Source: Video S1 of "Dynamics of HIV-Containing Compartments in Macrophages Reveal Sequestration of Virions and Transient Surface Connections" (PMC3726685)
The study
The authors infect primary human macrophages, grown from blood monocytes of healthy donors, with HIV-1 and use live imaging and electron microscopy to study where the virus is made and kept in these cells, including the internal virus-containing compartments already described in macrophages.

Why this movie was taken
It is part of the basic description of infection over several days. Macrophages were infected with HIV Gag-iGFP, a replication-competent virus with a macrophage-tropic Env and GFP inserted inside Gag, the structural protein that assembles virus particles. GFP fluorescence therefore reports Gag made by the cell. Left panel: transmitted light with GFP overlaid in green. Right panel: GFP epifluorescence alone, in grey. One image every 15 min on a Nikon Biostation; the caption places the movie between 2 and 4 days after infection. The printed clock starts at 00:00 and ends at 001:10:00, which appears to be days:hours:minutes (34 h) and does not count from infection. No scale bar is visible.

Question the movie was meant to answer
When and where is Gag seen in an infected macrophage, and do its distribution and the cell's behaviour change over time?

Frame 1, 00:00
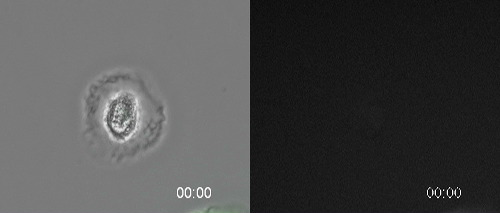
The macrophage sits before detectable Gag production. It is well spread, with a thick, granular body, where the nucleus and most organelles lie, surrounded by a thin lamella with a ruffled margin, the actin-driven edge a macrophage uses to crawl and sample its medium. Nothing in its shape suggests distress.

From other work, HIV-1 enters macrophages through CD4 and CCR5, then reverse transcribes slowly because these non-dividing cells keep dNTPs scarce, partly through SAMHD1. After integration, Tat boosts transcription and Rev exports the unspliced RNA that encodes Gag, so Gag is a late product. Gag is made in the cytosol, then multimerises on PI(4,5)P2-rich membrane, either at the cell surface or in virus-containing compartments, internal, tetraspanin-rich membranes that are often connected to the surface. The movie asks when Gag-iGFP appears and whether it stays diffuse or gathers in such sites.

Here the cell body is only marginally brighter than background in the GFP channel, which autofluorescence alone could explain, so Gag is absent or below detection. The frame alone cannot tell a silent or early provirus from an uninfected cell. A neighbour only just inside the field is several times brighter above background than this cell's body. That favours Gag already being made there, and so asynchronous infection, although only its edge is visible and autofluorescence differs between cells.

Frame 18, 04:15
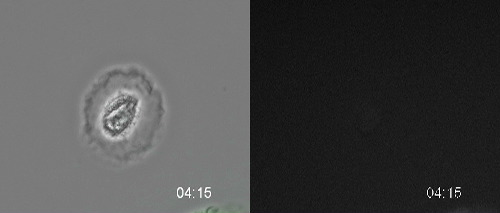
The macrophage keeps probing its surroundings without going anywhere, and it still makes no Gag that clearly exceeds background. Its ruffling moves around the margin: one flank is most active near 02:00, the opposite upper flank near 03:30, and by 04:15 the lamella is spread fairly evenly around the body. Such shifting sectors suggest that Rac- and Arp2/3-driven actin assembly starts and collapses locally, with no lasting front-rear polarity, so the cell body stays roughly in place while it elongates and reorients. At 02:00 a small rounded profile lies behind the ruffles, possibly a macropinosome closing on medium, though a fold of membrane would look alike.

The faint Gag-channel haze over the body at 04:15 is no stronger than at 00:00, so it is better read as autofluorescence than as onset. If this cell carries a provirus, Gag is still below detection, and the infection has not visibly impaired its actin machinery. The neighbour's signal persists without a clear rise.

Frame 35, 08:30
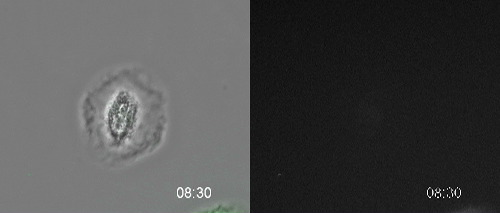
The macrophage is still ruffling and holding its place, and in the last half hour it has probably begun to make Gag. The faint signal over its thick body stays at the 00:00 level until about 07:45, so it is best read as autofluorescence. From 08:00 to 08:30 it rises in each successive image to slightly above anything seen before. This could be the first diffuse cytosolic Gag, but the step is still small; only a continued increase would settle it. No Gag puncta or internal compartment can be seen.

Ruffles strengthen on one flank at 05:00, switch sectors by 05:45, and at 07:45 form folds set back from the edge while a thin lamella reaches beyond them on another side. Folds like these probably ride actin flow inward, and some may close as macropinosomes. The cell body changes from tapered to compact to spindle-shaped, probably as cortical tension shifts. The neighbour's signal persists, but its small visible area varies too much to show a trend.

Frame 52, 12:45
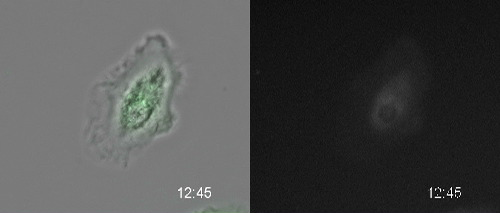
The macrophage has switched on Gag production, which answers the open question: it is infected. The slight rise that began by about 08:15 continues without a break: Gag-iGFP is an unmistakable haze over the body by 10:00, a clear signal by 11:15, and keeps climbing to 12:45. Its body signal roughly doubles every hour. A sustained, accelerating rise like this fits newly made Gag much better than autofluorescence, and suggests positive feedback, probably Tat acting on transcription, together with Rev-dependent RNA export.

Gag is still mostly diffuse, as expected for cytosolic protein before much assembly. It fills the body, reaches weakly into the lamella and surrounds a round dark zone that matches a rounded profile in transmitted light at 12:00. This is probably the nucleus, since Gag-iGFP is too large to diffuse in freely, though a large vacuole is possible. No distinct Gag compartment is resolved.

Meanwhile the cell polarises: a broad lamella leads on one side at 11:15–12:00, the body shifts that way, then the front narrows by 12:45. Early Gag production has not stopped its motility.

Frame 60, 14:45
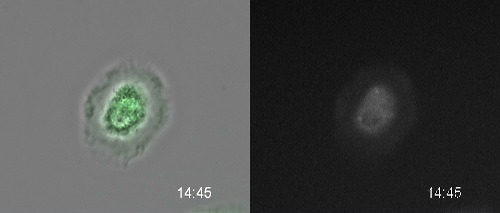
The macrophage keeps accumulating Gag, and the first hints of Gag concentrating locally appear. Gag-iGFP rises gradually through the interval. The body becomes more compact, and a thicker body looks brighter in widefield, but the lamella also becomes a faint halo, so new synthesis probably accounts for most of the rise.

Most Gag is still diffuse. By 14:30–14:45, small brighter spots stand out at the body's upper end and beside the round dark zone. These could be early assembly sites, at the surface or in virus-containing compartments, but they are barely above the haze and must persist to count. The dark zone stays at one end of the body and matches an oval profile with a dark, nucleolus-like spot inside, which favours the nucleus over a vacuole.

The cell also loses its polarity: ruffles switch flanks between 13:00 and 13:45, then the lamella spreads nearly all round. It did this before Gag appeared too, so the change need not be viral.

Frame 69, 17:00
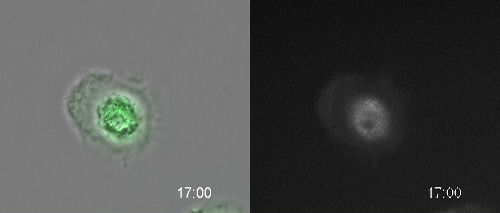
The macrophage flips its polarity within about an hour while its Gag accumulation slows. The cell's total Gag-iGFP grows by only about a fifth over this interval, after rising by more than half in the previous two hours. Synthesis may be easing, or loss by release or degradation may be catching up; bleaching could also flatten the curve.

A ruffling lamella builds on its lower right flank from 15:30 and extends furthest at 16:00–16:15, while the opposite margin pulls back into fine spikes, probably retraction fibres still adhering to the substrate. By 16:30 this front has collapsed, and by 17:00 a new one leads from the opposite, upper left side. Actin assembly and contraction thus remain vigorous about six hours after Gag became clear.

The cell body contracts from an oval to a compact disc and brightens more than the cell's total, so much of that brightening is Gag packed into a thicker body. Gag still surrounds the dark, probably nuclear zone and faintly fills each new lamella, as a mobile cytosolic pool would. The spots at 14:45 do not persist recognisably; the grain at 16:15–17:00 may be early assembly, but no stable compartment is resolved.

More of the neighbour enters view, with fluorescence in its body, making Gag production there more plausible.

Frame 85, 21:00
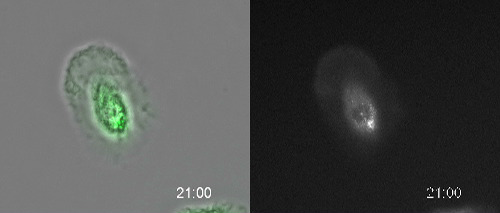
The macrophage has begun concentrating Gag along one side of its body, so part of the diffuse pool is probably now multimerising on membrane. Brighter Gag-iGFP grains line the edge of the cell body beside the dark, nuclear zone at 17:45–18:15. They form a crescent at 19:00, persist as a patch through 19:45–20:15, and by 21:00 make a compact cluster with separate puncta nearby. The cluster outshines the adjacent body and outlasts changes in cell shape, so thickness alone is a poor explanation. The region is what lasts; the grains within it rearrange from image to image.

This could be a nascent virus-containing compartment, or assembly on a patch of surface membrane; widefield cannot distinguish them. Plenty of Gag stays diffuse, reaching faintly into the lamella.

The lamella leads upward, then leftward, spreads nearly all round by 19:45–20:15, then forms a broad front by 21:00. The Gag-rich side mostly lies away from these fronts, so retrograde flow or rear polarity may help gather it, though this is a guess. Motility remains intact.

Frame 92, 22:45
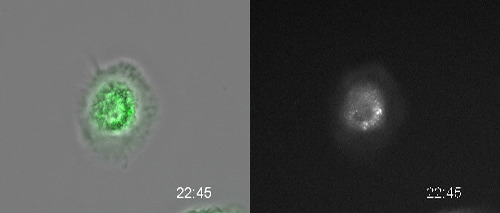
The macrophage now keeps much of its concentrated Gag in a shifting set of puncta along one side of the cell body. The 21:00 cluster spreads along the right flank by 21:15–21:30. By 22:00, Gag-iGFP puncta are scattered round the dark, nuclear zone; they gather at the right edge at 22:15–22:30, then form an arc along the lower right by 22:45.

Rearrangement within 15–30 min suggests that Gag sits on mobile membranes, perhaps small virus-containing compartments that cluster and separate, or on surface patches carried by cortical flow. Cell turning and focus could contribute, and individual puncta cannot be followed. Diffuse Gag persists, so synthesis probably still supplies these sites.

Meanwhile the upper-left front narrows, tapers to a point by 22:00 and collapses by 22:15. The body rounds up and, after a brief leftward protrusion, a lamella surrounds it. The puncta stay mostly on the right through this collapse, so an active front opposite them is not needed to hold them there.

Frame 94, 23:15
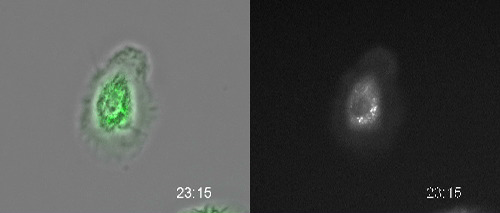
The macrophage starts a new front while holding its concentrated Gag at the opposite end, around the rear and right of the dark, nuclear zone. The two brightest parts of the 22:45 Gag-iGFP arc have counterparts at 23:15, so the arrangement is steadier than over the previous interval. At 23:00, finer puncta also appear on the left of the nuclear zone and fade by 23:15; small Gag-bearing membranes may be moving there, but a focus change would look similar. The close fit of the puncta around the nuclear zone suits perinuclear compartments, though surface patches above or below it remain possible.

A narrow ruffling lobe extends from the top at 23:00 and broadens by 23:15, while a smaller ruffle at the lower left subsides. The body narrows and tapers toward the lobe, probably under cortical contraction and pull from the front. Faint diffuse Gag fills the lobe but no puncta do, so the cytosolic pool enters new protrusions while the concentrated Gag is retained near the nucleus.

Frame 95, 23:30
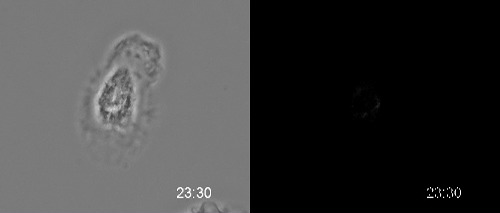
The macrophage pushes its new front further out and almost certainly keeps its Gag, despite the near-total loss of Gag-iGFP signal. The empty background and the neighbour go dark in the same 15 min, which points to a failed or weaker fluorescence exposure; Gag release, degradation or cell lysis would not dim cell-free areas. The strongest remaining signal lies at the right and lower edges of the nuclear zone, where the brightest puncta were at 23:15, so the concentrated Gag has probably stayed put. A weaker remnant at the upper left of the zone suggests that another concentrated group lies there too. Whether the diffuse pool changed cannot be judged here.

The lobe at the top extends and swells into a ruffled head that bends to the right, with small rounded profiles inside that could be macropinosomes or membrane folds. The body tapers toward it, while the lamella on the opposite side keeps its extent and spiky margin; it looks paler mainly because the GFP overlay is missing. Protrusion is therefore still concentrated in one front, and the cell keeps its integrity and motility.

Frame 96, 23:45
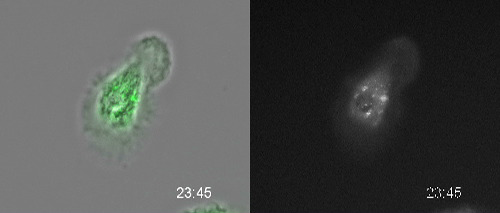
The macrophage kept its Gag through the dark frame: Gag-iGFP, the neighbour's signal and the background all return together at 23:45, confirming a failed exposure. The brightest puncta again lie at the right and lower edges of the nuclear zone, matching the strongest remnants at 23:30, so these sites have probably persisted. A bright group at the upper left, not distinct at 23:15, matches the weaker remnant there at 23:30, so it probably gathered or came into focus between 23:15 and 23:30. Finer puncta lie around and over the dark zone. Those over it must lie above or below the nucleus, if that is what it is, in compartments or on surface membrane.

The front narrows into a smoother, rounded lobe leaning right, and its small internal profiles are no longer distinct, so any macropinosomes may have shrunk or moved inward. Diffuse Gag enters it, still without clear puncta. The opposite lamella persists with a spiky margin, so the new front has not drawn in the rear.

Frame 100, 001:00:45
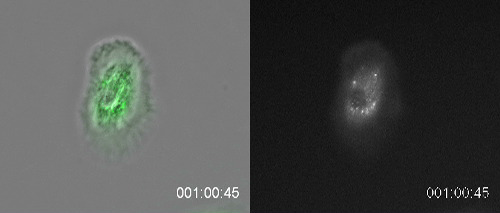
The macrophage replaces its front and again gathers its concentrated Gag at the opposite end. The lobe collapses by 24:00, and a broader ruffled front grows from the top by 24:15 and swings to face slightly left by 24:45. Faint diffuse Gag enters it, but no clear puncta do.

A compact Gag-iGFP cluster on the right flank looks brightest at 24:00, is probably the same structure at the lower right at 24:15, stretches into a streak at 24:30, and gives way by 24:45 to a row of smaller puncta around the rear of the nuclear zone. This suggests that it was a group of small Gag-bearing membranes that spread apart, perhaps virus-containing compartments, although a surface patch drawn out by cortical flow, or a focus change, could look similar. Two isolated puncta remain in the upper body, so the rearward bias is incomplete. Diffuse Gag persists, and continued front turnover shows that the cell's motility is intact some 13 hours after Gag became clear.

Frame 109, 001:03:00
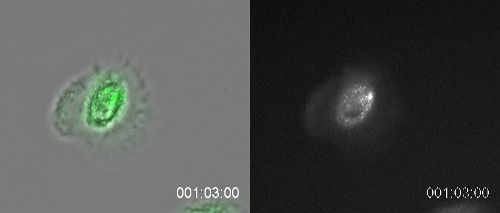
The macrophage gathers much of its concentrated Gag into one compact site again as it turns a new front to the left. Between 25:00 and 26:30 Gag-iGFP streaks and puncta line the right and lower right of the nuclear zone, with another group above it at 25:30. By 27:00 the brightest signal is a single cluster on the upper right flank, farther from the dark zone, while finer puncta ring the body. The body's long axis has tilted, but rotation alone does not explain the new spacing, so small Gag-bearing compartments have probably converged. A surface patch carried by cortical flow remains possible.

The top front narrows into a stalked lobe by 25:30 and collapses by 26:00. The lamella then spreads almost all round before a broad ruffled front forms on the left. The right-sided bias survives this turnover, suggesting a hold independent of any one front, perhaps microtubules or a stable membrane domain. Diffuse Gag still enters each lamella, while the body compacts, which partly brightens it.

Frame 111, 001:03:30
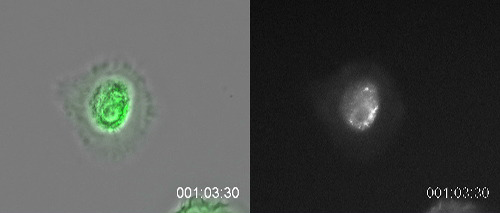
The macrophage shifts its concentrated Gag along one flank and draws it out again within 30 min, while its left front fails. The 27:00 cluster grows into a larger, irregular mass on the right flank at 27:15, as the fine puncta on the left become sparse, so more Gag-bearing membranes have probably joined it. By 27:30 Gag-iGFP forms a band hugging the lower right edge and curving under the nuclear zone. The band lies closer to that zone than the cluster did, so turning of the body alone does not explain the shift. Small compartments moving as a group would fit, but the close match to the body's edge also suits a surface-connected compartment or membrane patch. A separate spot stays near the top.

The broad front narrows to a stalked lobe by 27:15 and retracts by 27:30, leaving a spiky taper, probably retraction fibres. Only diffuse Gag had entered the lobe, so the concentrated pool again stayed with the body.

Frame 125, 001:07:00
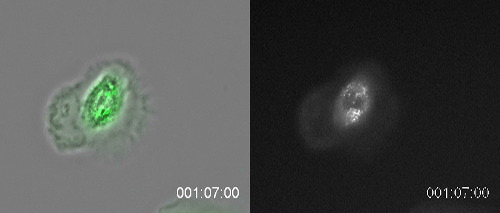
The macrophage now holds its concentrated Gag in one region for over three hours, which makes a lasting compartment more plausible. The Gag-iGFP band breaks into puncta by 28:00, re-forms as a bright arc at the lower right by 28:45, and condenses beside the nuclear zone by 29:15–29:45. By 31:00 it is an irregular, convoluted mass at the body's lower end, set in from the edge. That texture suggests packed small vesicles or a folded, interconnected compartment, and weakens the case for a patch on the side membrane; membrane above or below remains possible. Finer puncta still scatter elsewhere, so not all assembled Gag has been gathered. The cell's total Gag-iGFP is nearly level over these hours, so this gathering is mainly redistribution of Gag it already holds.

The lamella spreads nearly all round by 29:15–29:45, then a small lower-left lobe at 30:30 expands into a broad ruffled front by 31:00. The mass is no longer clearly opposite this front, so the rearward bias I stressed earlier is not a rule. Only diffuse Gag clearly enters the lobe, and motility persists about 20 hours after Gag became clear.

More of the neighbour comes into view at 28:00–30:00 and is now far too bright for autofluorescence at this cell's pre-Gag level, so it too is almost certainly making Gag.

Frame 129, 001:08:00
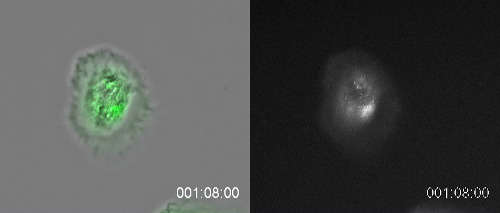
The macrophage keeps its main Gag store through another collapse of its front, then draws it into a tighter cluster. The convoluted mass spreads into a band below the nuclear zone at 31:15. It loosens into puncta along the lower and right rim as the body rounds up at 31:30, regroups at the lower right by 31:45, and is one compact patch by 32:00. Gag-iGFP puncta elsewhere grow sparser, which suits small compartments converging, but the image is softer at 32:00, so defocus may be merging or hiding some.

The region has now lasted over four hours while its internal arrangement changes within 15 min, as expected of linked or clustered membranes rather than a rigid body. It again reaches the body's edge, so I discounted a patch on the side membrane too readily at 31:00.

The left front, still ruffling at 31:15, is gone by 31:30; the lamella then surrounds the body and ruffles at the upper left by 32:00.

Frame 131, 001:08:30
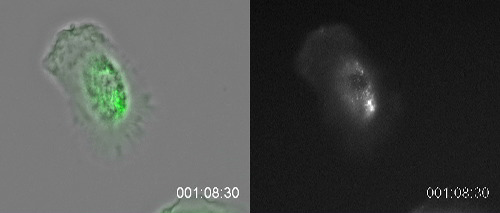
The macrophage builds its upper-left ruffle into a broad leading lamella within 30 min, leaving its main Gag store at the rear. The body lengthens and tilts toward this front, while the opposite margin thins to spikes, probably retraction fibres; protrusion and contraction again look coordinated. Diffuse Gag-iGFP faintly fills the new lamella. Its rim is brighter along one stretch at 32:15; by 32:30 the rim still shows faintly and one small bright spot stands out on it. A thick ruffle fold would explain both, but a small Gag assembly site at the edge cannot be excluded.

At 32:15 the rear patch resolves into separate bright elements, with puncta extending up the right flank. By 32:30 the brightest group sits tight against that flank, still linked by a chain of puncta toward the nuclear zone. The smooth patch at 32:00 therefore probably owed part of its compactness to defocus, as suspected. This texture fits clustered small compartments, although surface-connected membrane along the flank remains possible. Puncta also remain near the body's upper end, so gathering is still incomplete.

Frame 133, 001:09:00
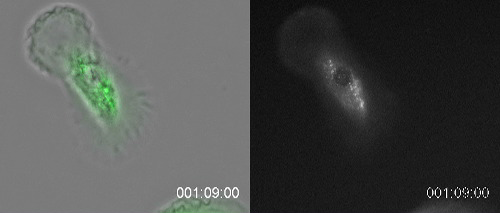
The macrophage pulls its body toward the upper-left front and, as it does so, strings its main Gag store out along the right flank. The bright rear cluster at 32:30 loosens by 32:45 into a chain running up to the nuclear zone, and by 33:00 it is a row of finer, more even Gag-iGFP puncta. The puncta stay sharp while the brightest signal drops, so dispersal explains this better than defocus, although a shift of focal plane could contribute. Small compartments spreading apart as the body narrows would fit; so would surface-connected membrane stretched along the flank. Another group lies ahead of the nuclear zone, nearer the front, so the store's rearward bias has weakened.

The front extends into a rounded lamella with ruffles confined to its rim, and only diffuse Gag clearly enters it. The body becomes a spindle and moves forward, while the spiky rear margin largely stays put, as expected if adhesions there still hold.

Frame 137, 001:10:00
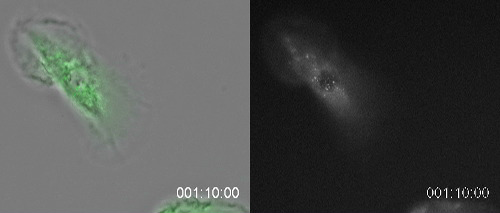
The macrophage disperses its main Gag store while staying motile. The row of Gag-iGFP puncta brightens on the rear right flank at 33:15, then folds into a loop-like cluster behind the nuclear zone and inside the body's edge by 33:30. This cluster shrinks by 33:45; at 34:00 only fine puncta remain, around and over the nuclear zone and in a line that reaches into the base of the front with the granular body. The cell's total Gag-iGFP stays level throughout, so the Gag is spread out rather than lost; bulk release or degradation would have lowered it, unless new synthesis made up the difference. Linked small compartments coming apart would fit. In other macrophages, actin depolymerisation disperses compact surface-connected compartments into smaller ones (PMC3751737), so actin remodelling as the cell stretches is one possible cause. A focal shift could hide some clusters, since sharp puncta over the nucleus imply a plane above or below it. The main store at 31:00 is therefore better read as a reversible gathering, while diffuse Gag persists.

The front extends furthest around 33:15–33:30, then shortens as the granular body stretches into it. The rear tapers by 34:00, probably as adhesions release. Some 23 hours after Gag became clear, the cell still protrudes and contracts, without visible lysis.

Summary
An HIV-1-infected macrophage turns on viral Gag late, then sorts part of it from a diffuse cytosolic pool into mobile concentrated sites, while its actin-driven motility continues. Gag-iGFP first rises above the cell's steady autofluorescence at about 08:15, roughly doubles every hour to 12:45, and is clear to the eye by 11:15. Total Gag climbs more slowly after about 16:00 and is nearly level from about 28:00. It is still mostly diffuse at 17:00, filling the body, weakly entering the lamella and sparing a dark, probably nuclear zone. Grains line one side from 17:45, and a cluster forms by 21:00. Puncta then repeatedly gather and separate within 15–30 min, often at the rear or right flank, forming a convoluted mass at 31:00. They are probably Gag multimers on membrane, and most Gag stays diffuse. By 34:00 the mass has dispersed into fine puncta with no fall in total Gag. The near-blank fluorescence at 23:30 was a failed exposure, not Gag loss. Fronts form and collapse throughout; the cell wanders by less than its own width until it elongates and moves forward about twice as fast in the last three hours, without visible lysis.

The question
The movie answers this partly. It clearly shows when Gag becomes detectable: not above baseline until about 08:00, rising from about 08:15, clear by 11:15. The clock does not give time since infection. It also clearly shows redistribution, from mostly diffuse (17:00) to puncta and clusters around the nuclear zone (21:00, 31:00), then fine puncta (34:00). Where the concentrated Gag sits is unresolved: the 31:00 mass suits internal virus-containing compartments, but widefield imaging cannot exclude surface membrane. Behaviour changes little with Gag onset; ruffling, polarity turnover and body wandering continue at a similar pace. This does not show that infection has no effect. In other work HIV-1 slows macrophages on flat surfaces through Nef (PMC4594015), and Nef is made before Gag, so the early hours are not an uninfected baseline. The late spindle shape and forward movement cannot be attributed to infection from one cell without an uninfected control.

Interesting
First, the gathered Gag comes apart again (21:00–22:00, 31:00–34:00). Small compartments may cluster and separate, or a connected compartment may change shape. Elsewhere, surface-connected compartments stayed stable over about an hour of imaging but dispersed when actin was depolymerised (PMC3751737). I am fairly sure of the rearrangement, less so of its cause. Fast confocal z-stacks with a tetraspanin label and a surface-accessible dye, with and without nocodazole or latrunculin, would test this.

Second, diffuse Gag enters lamellae, but clear puncta generally do not, even as fronts turn over. A single spot on the front's rim at 32:30 is a possible exception, and at 34:00 puncta enter the base of the front with the granular body. Organelle exclusion from thin lamellae or microtubule tethering could retain them. I am moderately sure, since dim puncta could be missed. Puncta tracking with labelled microtubules, and TIRF for dim basal puncta, would help.

Third, the final dispersal coincides with elongation and forward movement (33:00–34:00), while total Gag is unchanged, so the store is probably redistributed rather than released. Stretching might pull it apart, or focus might mislead. I am unsure, having one event. Many cells tracked in 3D, or confined to micropatterned lines, could show whether shape drives dispersal.

